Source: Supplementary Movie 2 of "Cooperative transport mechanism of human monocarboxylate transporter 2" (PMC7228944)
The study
The authors measure how human MCT2, a proton-linked membrane transporter, moves pyruvate across the plasma membrane of cultured cells, and determine the protein's structure by cryo-electron microscopy.

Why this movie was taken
It is a raw recording from the pyruvate efflux assay. HEK293T cells express wild-type MCT2 and pyronic, a genetically encoded FRET sensor of intracellular pyruvate. The frames are spectrometer images of emitted light, not ordinary cell pictures: position along the vertical streak is wavelength. The cyan ellipse marks the mTFP peak (492 nm), the yellow ellipse the Venus peak (528 nm). The mTFP/Venus ratio reports pyruvate: higher ratio, more pyruvate. A second, dimmer streak on the left is unlabelled. Excitation 420/20 nm. The cell starts in 10 mM pyruvate; perfusion is switched to pyruvate-free buffer at 60 s (movie legend; the methods say after 80 s). One image per 2.5 s; printed clock 0 to 445 s. No scale bar.

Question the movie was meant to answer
Does the sensor's emission at the two peaks change after external pyruvate is removed, and if so, in which direction and how fast?

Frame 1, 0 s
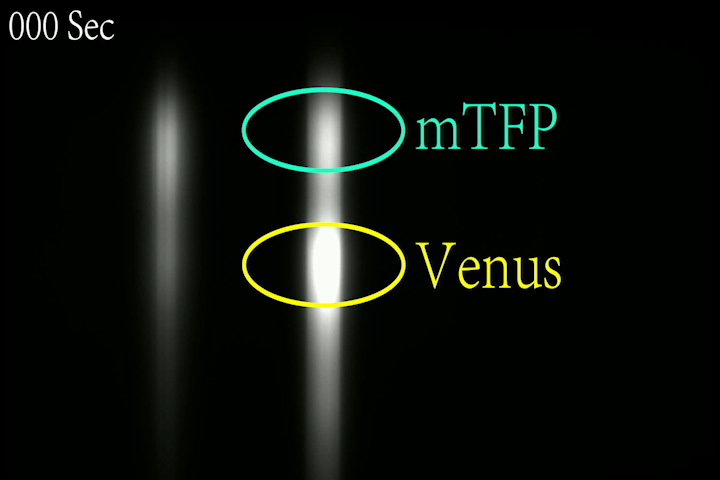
The system is a HEK293T cell whose plasma membrane carries human MCT2 and whose cytosol contains pyronic. MCT2 moves one pyruvate together with one proton, in either direction, driven by the combined gradients of the two. Pyronic, from other work, places the bacterial pyruvate-binding protein PdhR between mTFP and Venus; when pyruvate binds, the fluorophores exchange less energy, so mTFP brightens and Venus dims (PMC3897509).

With 10 mM pyruvate outside, the cell should now be loaded, with inward and outward transport near balance and the sensor, which responds from about 10 µM to 1 mM, probably close to saturation. Both emission peaks are present, and Venus is still the stronger. Since 420 nm light excites mainly mTFP, substantial energy transfer probably persists even in the loaded sensor, so a bright Venus peak does not mean an empty cell. The Venus peak is clipped to white, so mTFP and the unclipped long-wavelength shoulder of Venus will be the safer readouts. The dimmer streak has only a weak shoulder at the Venus wavelength and may be autofluorescence or a dim neighbouring cell.

Removing external pyruvate should reverse the gradient and make MCT2 export pyruvate with protons. If so, mTFP should fall and Venus rise, although LDH, mitochondria and endogenous transporters could also drain the pool. One frame cannot yet show any flux.

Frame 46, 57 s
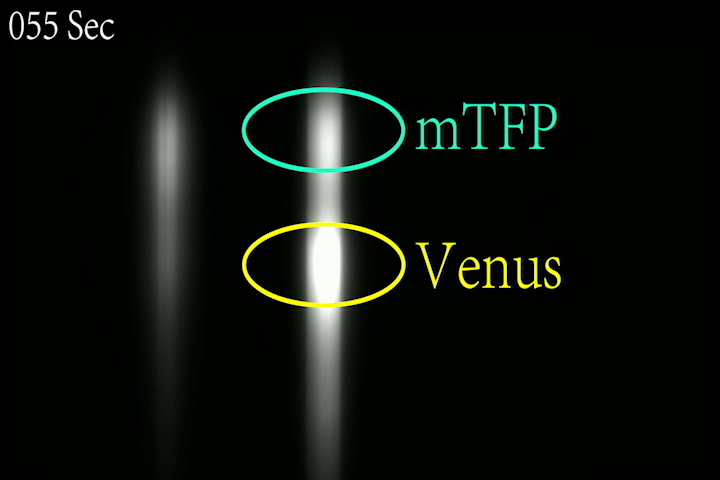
The loaded cell is not quite at a flat baseline. Over the first 55 s on the clock, before the buffer switch on either stated timing, mTFP brightens by about 5% while the unclipped long-wavelength shoulder of Venus slips by about half a percent. More mTFP and slightly less Venus is the pattern of less energy transfer, as if a little more pyronic were binding pyruvate. MCT2 could still be finishing the loading, carrying in more pyruvate than metabolism consumes.

A different cause is at least as likely. If pyronic is near saturation in 10 mM pyruvate, as I suspect, extra pyruvate could hardly move it, whereas slow bleaching of Venus or an optical drift would. The unlabelled streak also dims over this time, more at Venus than at mTFP wavelengths, and in the same study's influx recording the ratio creeps upward before any pyruvate is supplied. A later fall in mTFP would run against this drift and so would be hard to blame on it. Near saturation, export could also begin promptly after washout yet show up only after a lag, once the pool falls into the sensor's range.

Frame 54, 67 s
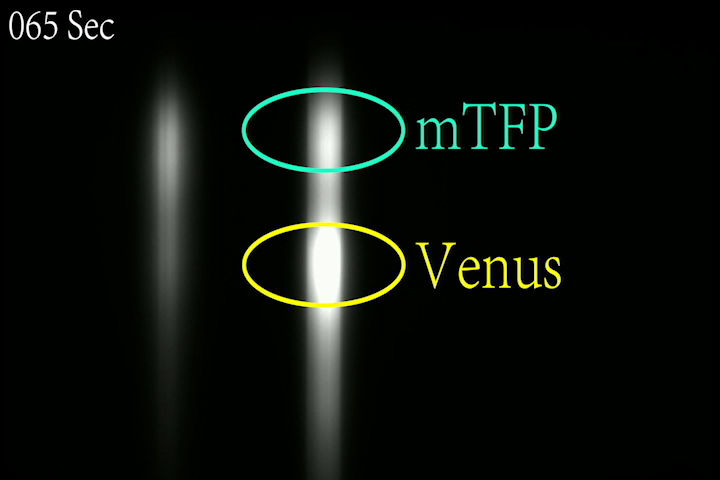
Pyronic still reports a loaded cell: from 55 to 65 s on the clock mTFP gains only about another half percent, continuing its slow earlier rise, and the long-wavelength shoulder of Venus does not brighten. By the legend, pyruvate-free buffer has been flowing for only about 5 s; by the methods, the switch has not happened. From about 63 s both streaks begin to narrow and the unlabelled one starts to shift, a change in optics or cell position that may mark the disturbance of a buffer change, which would favour the legend.

If the legend is right, a short silence is still expected. The bath must first clear, and while millimolar pyruvate remains at the cell surface, MCT2 will keep carrying it inward as well as outward. Even once net export with protons begins, a probably near-saturated pyronic would stay pyruvate-bound until the cytosolic pool falls far enough. The lack of any mTFP fall thus does not show that MCT2 is inactive or slow. It does show that any change in flux so far has not measurably unloaded the sensor.

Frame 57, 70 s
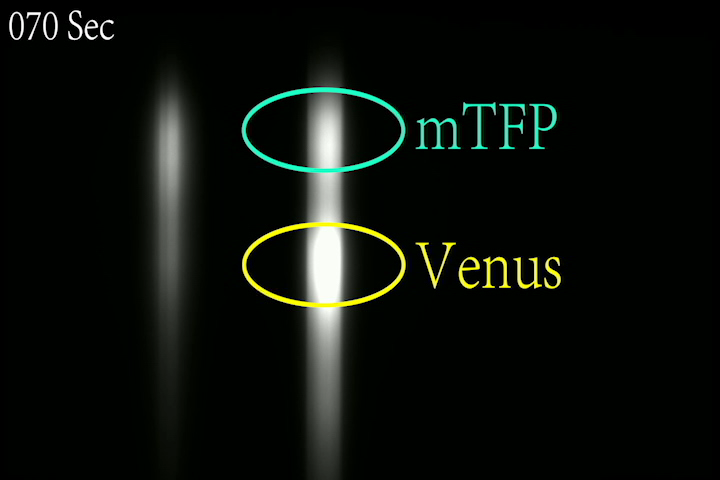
Pyronic still reports a loaded cell at 70 s on the clock: mTFP has not dimmed, and the unclipped shoulder of Venus has not brightened. The narrowing of both streaks and the shift of the unlabelled one become abrupt here. That is not a sensor response, but it fits the arrival or switching of perfusion and so, tentatively, the legend's 60 s rather than the methods' 80 s.

If washout has begun, enough pyruvate remains in the cytosol to keep the sensor's occupancy essentially unchanged. Any net export by MCT2, together with consumption by LDH and mitochondria, has not yet drained the pool visibly into the sensor's responsive range. Slow release of pyruvate by pyronic is a less likely cause of the delay, since in other work it responds rapidly to pyruvate changes in HEK293 cells (PMC3897509). Slow delivery of the new buffer is a strong candidate: in the same study's influx recording, where no stored pool could hide the change, the sensor's fast response starts only about 20-30 s after the stated switch. A large starting pool could add to that, and this interval cannot separate the two.

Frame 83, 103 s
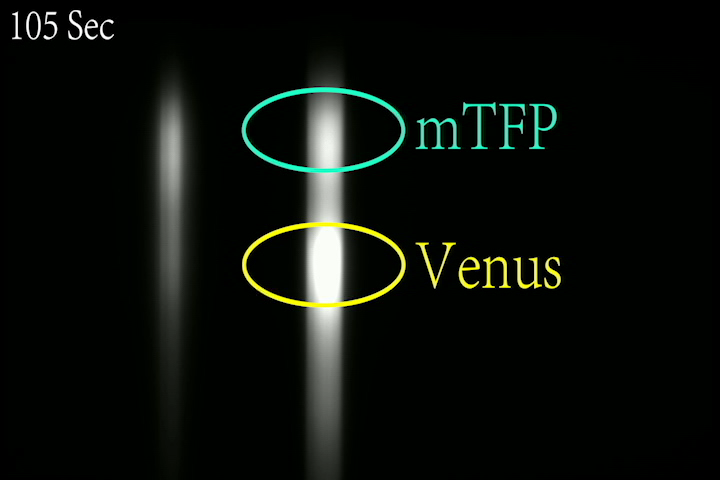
Pyronic still reports a largely loaded cell at 105 s on the clock, but its slow rise has ended. mTFP stops brightening at about 70 s, holds, then slips by just under 1%, mostly after about 100 s, while the long-wavelength shoulder of Venus is unchanged within flicker. Both stated switch times have now passed, by about 45 or 25 s. If buffer delivery takes about 20-30 s, as the same study's influx recording suggests, the bath around this cell may have cleared only recently, and on the methods' timing there may be almost no cellular lag to explain.

On the legend's timing, a pyruvate reserve probably contributes. In other work, pyronic binds pyruvate with a dissociation constant near 0.1 mM (PMC3897509), so a fall from several millimolar to 1 mM would lower occupancy only from about 98% to 90%. MCT2 could therefore be exporting fast, with protons, while the sensor barely registers it. If so, mTFP should start falling visibly once the pool drops below about 1 mM. The small dip is a hint that export is beginning to show, not yet proof.

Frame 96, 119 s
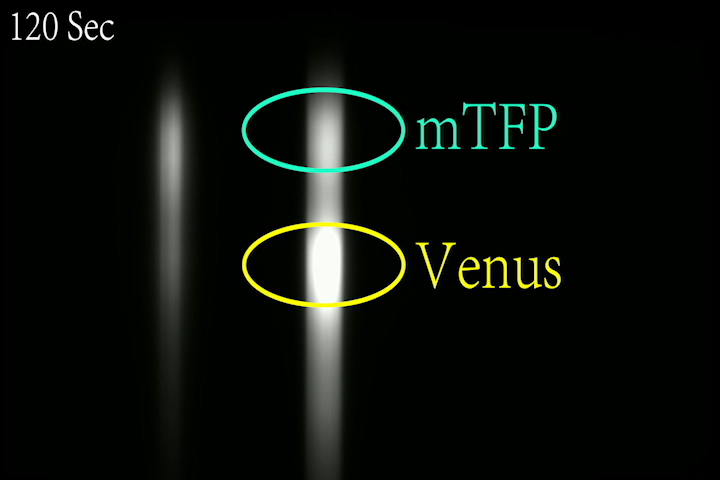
The cell is now losing pyruvate far enough for pyronic to report it. mTFP dims by about 8% between 105 and 120 s on the clock, with steps that grow after about 110 s, and at the same time the unclipped long-wavelength shoulder of Venus brightens by a little over 1%. Opposite changes at the two fluorophores are the signature of restored energy transfer: PdhR is releasing pyruvate and mTFP passes more of its energy to Venus. Focus drift, weaker excitation or bleaching would not raise Venus. The unlabelled streak fades slightly, but equally at both wavelengths.

The fall begins gradually, some 25 to 50 s after the stated switch times, as expected from delayed buffer delivery plus any reserve that had to drain before the sensor's occupancy dropped. The slight dimming just before 105 s was therefore probably the onset. MCT2 is the likely main exporter, moving pyruvate out with protons, though LDH, mitochondria and endogenous MCTs may contribute; in other work, plain HEK293 cells take up pyruvate through MCTs (PMC3897509). Proton export could also alkalinise the cytosol, but pyronic is little affected by pH in that work, so this is probably minor.

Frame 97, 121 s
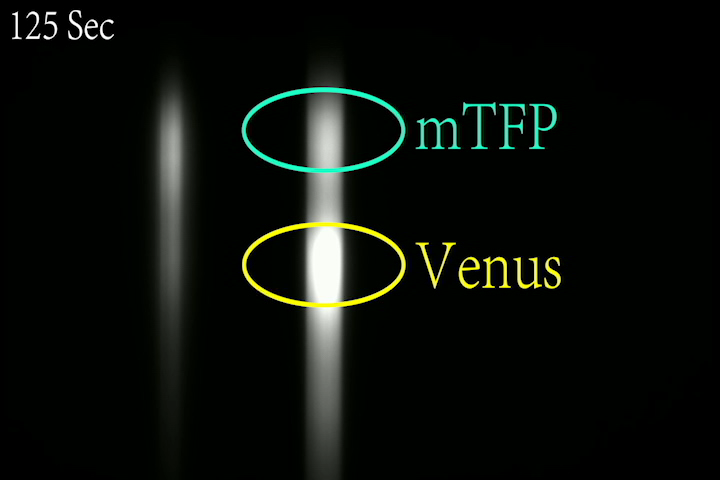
The cell is losing pyruvate quickly, and pyronic unloads at its fastest pace so far. In this single image step, from 120 to 125 s on the clock, mTFP drops by about 3%, far beyond flicker and larger than any earlier step. The Venus shoulder stays at its raised level, and its gain within this one step is too small to separate from flicker.

The accelerating fall is expected as the pool passes through the sensor's dissociation constant, where a given loss of pyruvate frees the most PdhR sites; it need not mean that MCT2 itself has sped up. With the bath now probably close to pyruvate-free, MCT2 can no longer simply swap pyruvate across the membrane. Each carrier that releases pyruvate and a proton outside must turn back inward empty, a step thought to limit net transport in the related MCT1. In other work, MCT2 takes up pyruvate with a Km of tens of micromolar. If its inward-facing site is similar, export could stay near its maximum until the pool is almost gone; if that site binds more weakly, or the bath is still clearing, the loss should tail off gradually.

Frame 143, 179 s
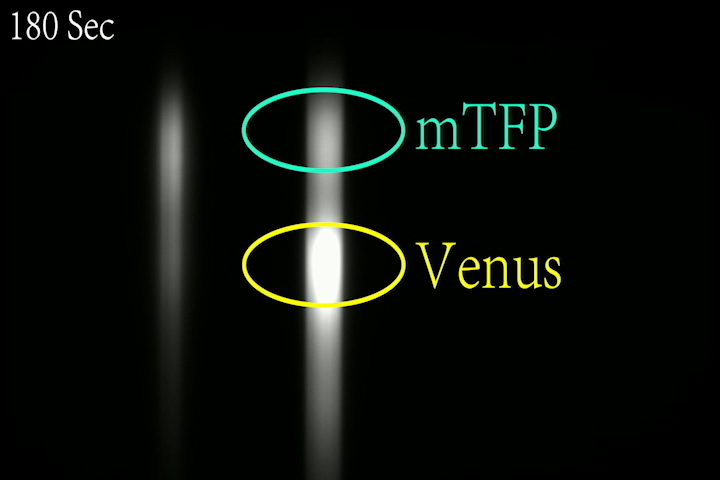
The cell has drained most of the pyruvate that pyronic can detect and reaches its lowest level. mTFP keeps dimming in progressively smaller steps, bottoms out at about 150-155 s on the clock, roughly 22% below its level just before the fall, then turns up by less than 1% by 180 s. The Venus shoulder rises by a further 1-2% and levels with it. Most of the unloading took about 30 s, with its midpoint near 120 s. The unlabelled streak keeps fading slowly, but its mTFP-to-Venus balance does not change, so neither lost excitation nor a spectral shift explains the response.

The slowing is expected as the pool falls below the sensor's dissociation constant: few PdhR sites remain occupied, and MCT2 finds less pyruvate to bind inside. The low point probably means that any pyruvate made by glycolysis is balanced by export and mitochondrial or LDH use, or that pyronic is near its floor; it does not prove zero pyruvate. The reciprocal rise of Venus now supports true unloading. MCT2's share of the drainage would need cells lacking it or an inhibitor to establish.

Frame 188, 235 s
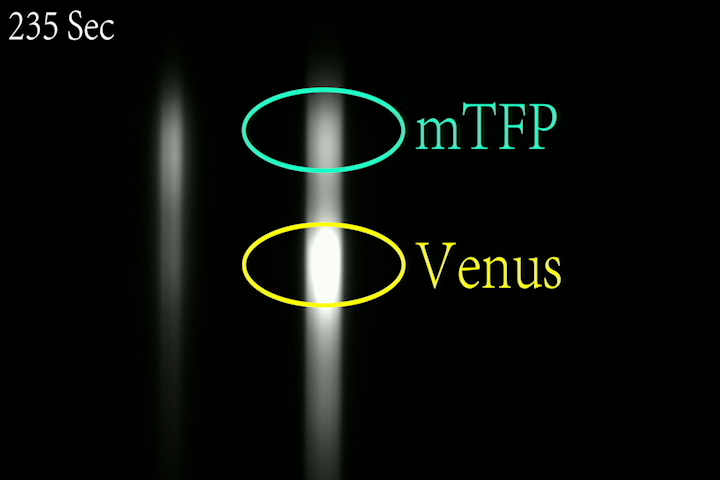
Pyronic no longer sits at its lowest level: mTFP begins to creep back. Between 180 and 235 s on the clock mTFP brightens by nearly 3%, steadily and well beyond flicker, and the Venus shoulder loses just under 1%. About an eighth of the earlier fall has been undone. The reciprocal change means less energy transfer in the sensor, but at a small fraction of the speed of the unloading.

Two explanations fit. Pyruvate may be slowly refilling from glycolysis faster than MCT2, mitochondria and LDH remove it. Or Venus may be slowly losing function, which frees mTFP without any pyruvate; the loaded cell showed a similar creep before the switch, and so did the pyruvate-free cell in the same study's influx recording, which makes drift the more economical guess. With pyruvate-free buffer flowing past, exported pyruvate is carried away and MCT2 has little to bring back in, so a refill would have to outrun an active exporter. The remaining mTFP light at the low point need not mean leftover pyruvate, because energy transfer is incomplete even in the empty sensor. The rapid, bounded fall still stands as unloading.

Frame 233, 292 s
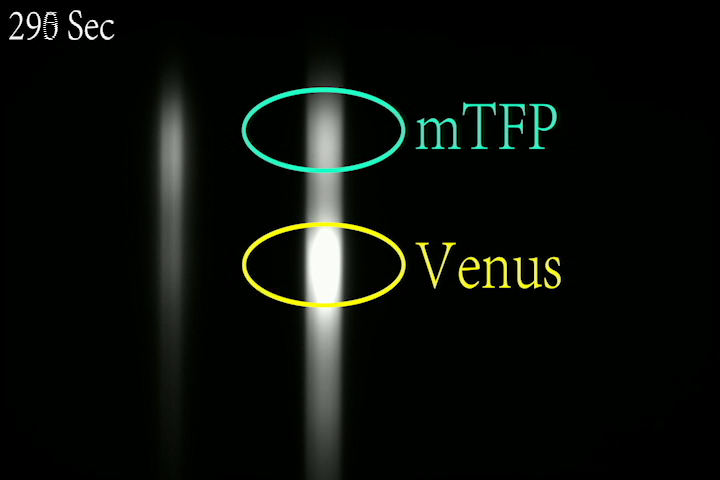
The sensor keeps drifting back toward its loaded state. From 235 s to about 290 s on the clock mTFP gains another 3%, and the Venus shoulder falls slightly again, so roughly a quarter of the earlier loss has been reversed. The unlabelled streak fades meanwhile but holds its mTFP-to-Venus balance, so the optics alone probably do not produce the change.

The slow return bears on the pH caveat I raised earlier. If proton export had alkalinised the cytosol and made Venus a better acceptor, pH regulation would by now be reversing that, and mTFP would creep up as it does here. In other work, however, pyronic's pyruvate sensing is little affected by pH in the physiological range (PMC3897509), and the fall was rapid while this rise is slow, so pH probably explains at most a small part of either. Slow stores, such as mitochondrial pyruvate or lactate reoxidised by LDH, could also refill the pool a little, as could glycolysis. MCT2 probably carries out whatever supply there is, and nothing here measures that flux.

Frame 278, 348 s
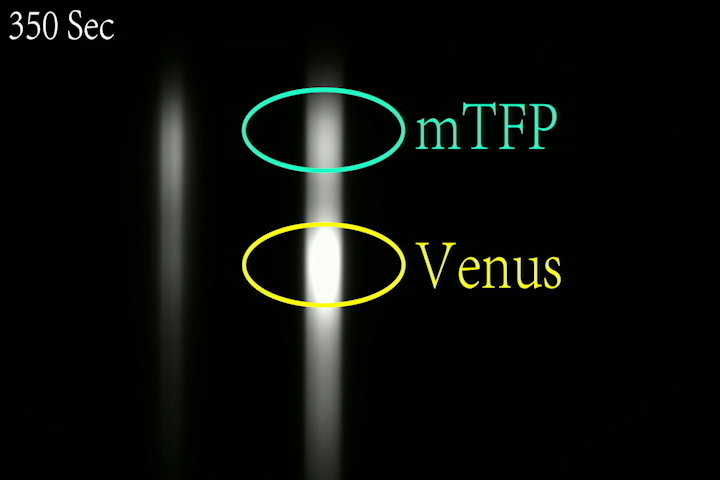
Pyronic continues its slow return. From about 290 s to 350 s on the clock mTFP brightens by another 3% while the Venus shoulder drops by about 1%, so the sensor has retraced more than a third of its fall without any sign of levelling.

This steady, reciprocal creep is what loss of working Venus would produce, because mTFP then keeps energy it would have passed on. In other work, yellow fluorescent proteins are prone to bleaching, which can create false FRET changes (PMC5607329), whereas pyronic in neurons was stable for up to an hour under mild illumination (PMC12551602); the illumination here is unknown. Refilling by glycolysis would look the same in mTFP. Either way, the low level at about 150-155 s, not the signal now, is the better low-pyruvate reference. Whether even that was the true floor or a small residual pool, with glycolytic supply matched by MCT2 export and metabolism, cannot be told here. The information about export speed lies in the fall between about 105 and 150 s; the slow rise says little about how fast MCT2 is still cycling.

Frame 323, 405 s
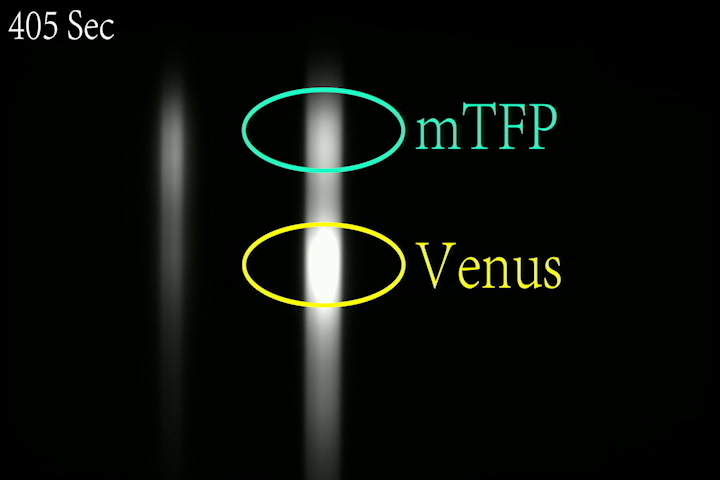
The sensor's drift toward a loaded-looking state quickens. Between 350 and 405 s on the clock mTFP gains about 4% and the Venus shoulder loses a little over 1%, so more than half of the earlier fall has now been reversed. The Venus shoulder has dropped slightly below its level in the fully loaded cell, although mTFP has not regained its loaded brightness. Pyruvate rebinding alone should return both together, so some loss of Venus emission, by bleaching or general dimming, is probably involved.

The quickening is less easy for simple bleaching, which should proceed at a constant or falling rate, and so leaves room for rising pyruvate from glycolysis or lactate that outruns removal by MCT2 and metabolism. Returning pyruvate to the bath would be the direct test of how much working sensor is left, since a cell with active MCT2 should then brighten in mTFP rapidly. The background describes no re-addition, and nothing as fast as the earlier unloading occurs here, so this rise should not be read as a demonstrated reloading.

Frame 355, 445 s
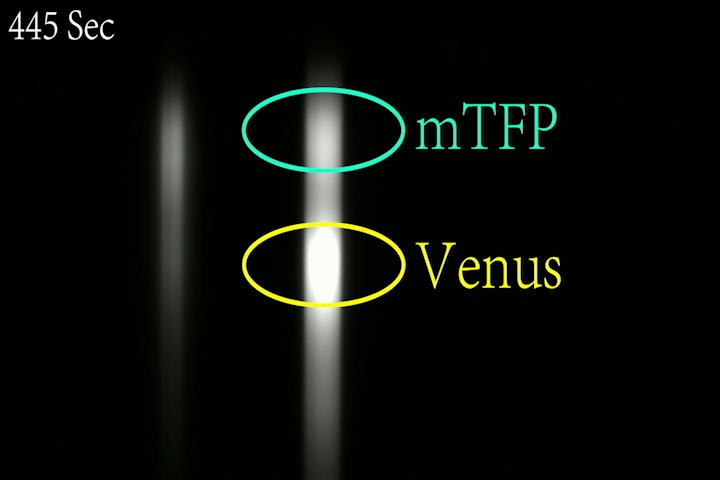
The cell ends the recording with pyronic well on its way back toward its loaded appearance. From 405 to 445 s on the clock mTFP brightens by another 3-4%, its fastest creep since the fall, while the Venus shoulder slips by a little under 1%. About two thirds of the mTFP loss has now been undone, over nearly 300 s, against about 30 s for most of the fall.

Taken at face value, this would mean roughly 0.3 mM pyruvate in a cell bathed in pyruvate-free buffer with MCT2 in its membrane, using pyronic's known affinity (PMC3897509). That seems unlikely, and Venus now lies below its loaded level, so sensor drift probably contributes much of the rise, with some glycolytic refilling possible. The answer on direction and timing comes from the fall: mTFP dimmed after external pyruvate was removed, starting near 105 s and bottoming at about 150 s, while Venus rose in its unclipped shoulder, as expected if the cytosol lost pyruvate and PdhR emptied. MCT2-mediated export with protons is the likely main route, but this single cell cannot separate it from endogenous MCTs and metabolism; matched cells without MCT2 would.

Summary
MCT2 carries one pyruvate with one proton in either direction, so the cell's pyruvate follows the combined gradients across its membrane. Pyronic reports cytosolic pyruvate: when PdhR releases it, mTFP passes more energy to Venus, so mTFP dims and Venus brightens. In 10 mM pyruvate mTFP crept up by about 5% in the first minute, then held from about 70 s. Both streaks narrowed abruptly at about 63-78 s, perhaps marking the buffer change. mTFP began to dim near 105 s, was half-way down at about 120 s, and bottomed at about 150-155 s, some 22% lower; the unclipped shoulder of Venus rose by 2-3% at the same time. The cell therefore probably lost most of its sensor-detectable pyruvate within about 30 s, with MCT2 the likely main exporter, helped by endogenous MCTs and metabolism. There was no plateau: mTFP then rose steadily and Venus fell until 445 s, undoing about two thirds of the mTFP loss. The unlabelled streak faded by about a third overall, but its mTFP-to-Venus balance hardly changed after the first minute.

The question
Yes for direction and timing. After external pyruvate is removed, mTFP falls and Venus rises, so the mTFP/Venus ratio falls, the direction expected when pyronic loses pyruvate. Judged from the unclipped Venus shoulder, the ratio drops by about a quarter, but these are display values and not a calibrated ratio, because the Venus peak is clipped. The 0 and 70 s frames show the loaded level, 121 s the fall under way and about 150-179 s the low level; later frames drift back. Most of the fall takes about 30 s, after a lag of roughly 25-45 s depending on the true switch time. Attributing it to MCT2 needs cells without MCT2.

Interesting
First, the fall looks first-order. Taking 0.107 mM affinity (PMC3897509), a saturated start and an empty low point, pyruvate drops about tenfold every 10 s from about 1 mM to 0.01 mM. A carrier saturating at tens of micromolar should instead drain at a constant rate and stop abruptly. MCT2's inward-facing site may bind more weakly, or the cell may simply follow the clearing bath. In the companion influx movie the fast response also starts 20-30 s after the switch, so delivery probably explains much of the lag. Confidence is low to moderate; test with a tracer dye in the perfusate and calibrated pyronic.

Second, the late reciprocal creep could be Venus bleaching, pyruvate refilling from glycolysis or a pH shift. A similar upward creep occurs before the switch here and in pyruvate-free buffer in the influx movie, and Venus ends below its loaded level, which favours drift; its quickening does not fit simple bleaching. Confidence is moderate for some drift; test with re-added pyruvate, a glycolysis inhibitor and lower excitation.

Third, the unlabelled streak peaks near the mTFP range, has only a weak Venus shoulder and does not respond to washout. Autofluorescence is possible, as is a neighbouring cell with poorly matured Venus. Confidence is low; test with sensor-free cells and direct Venus excitation.

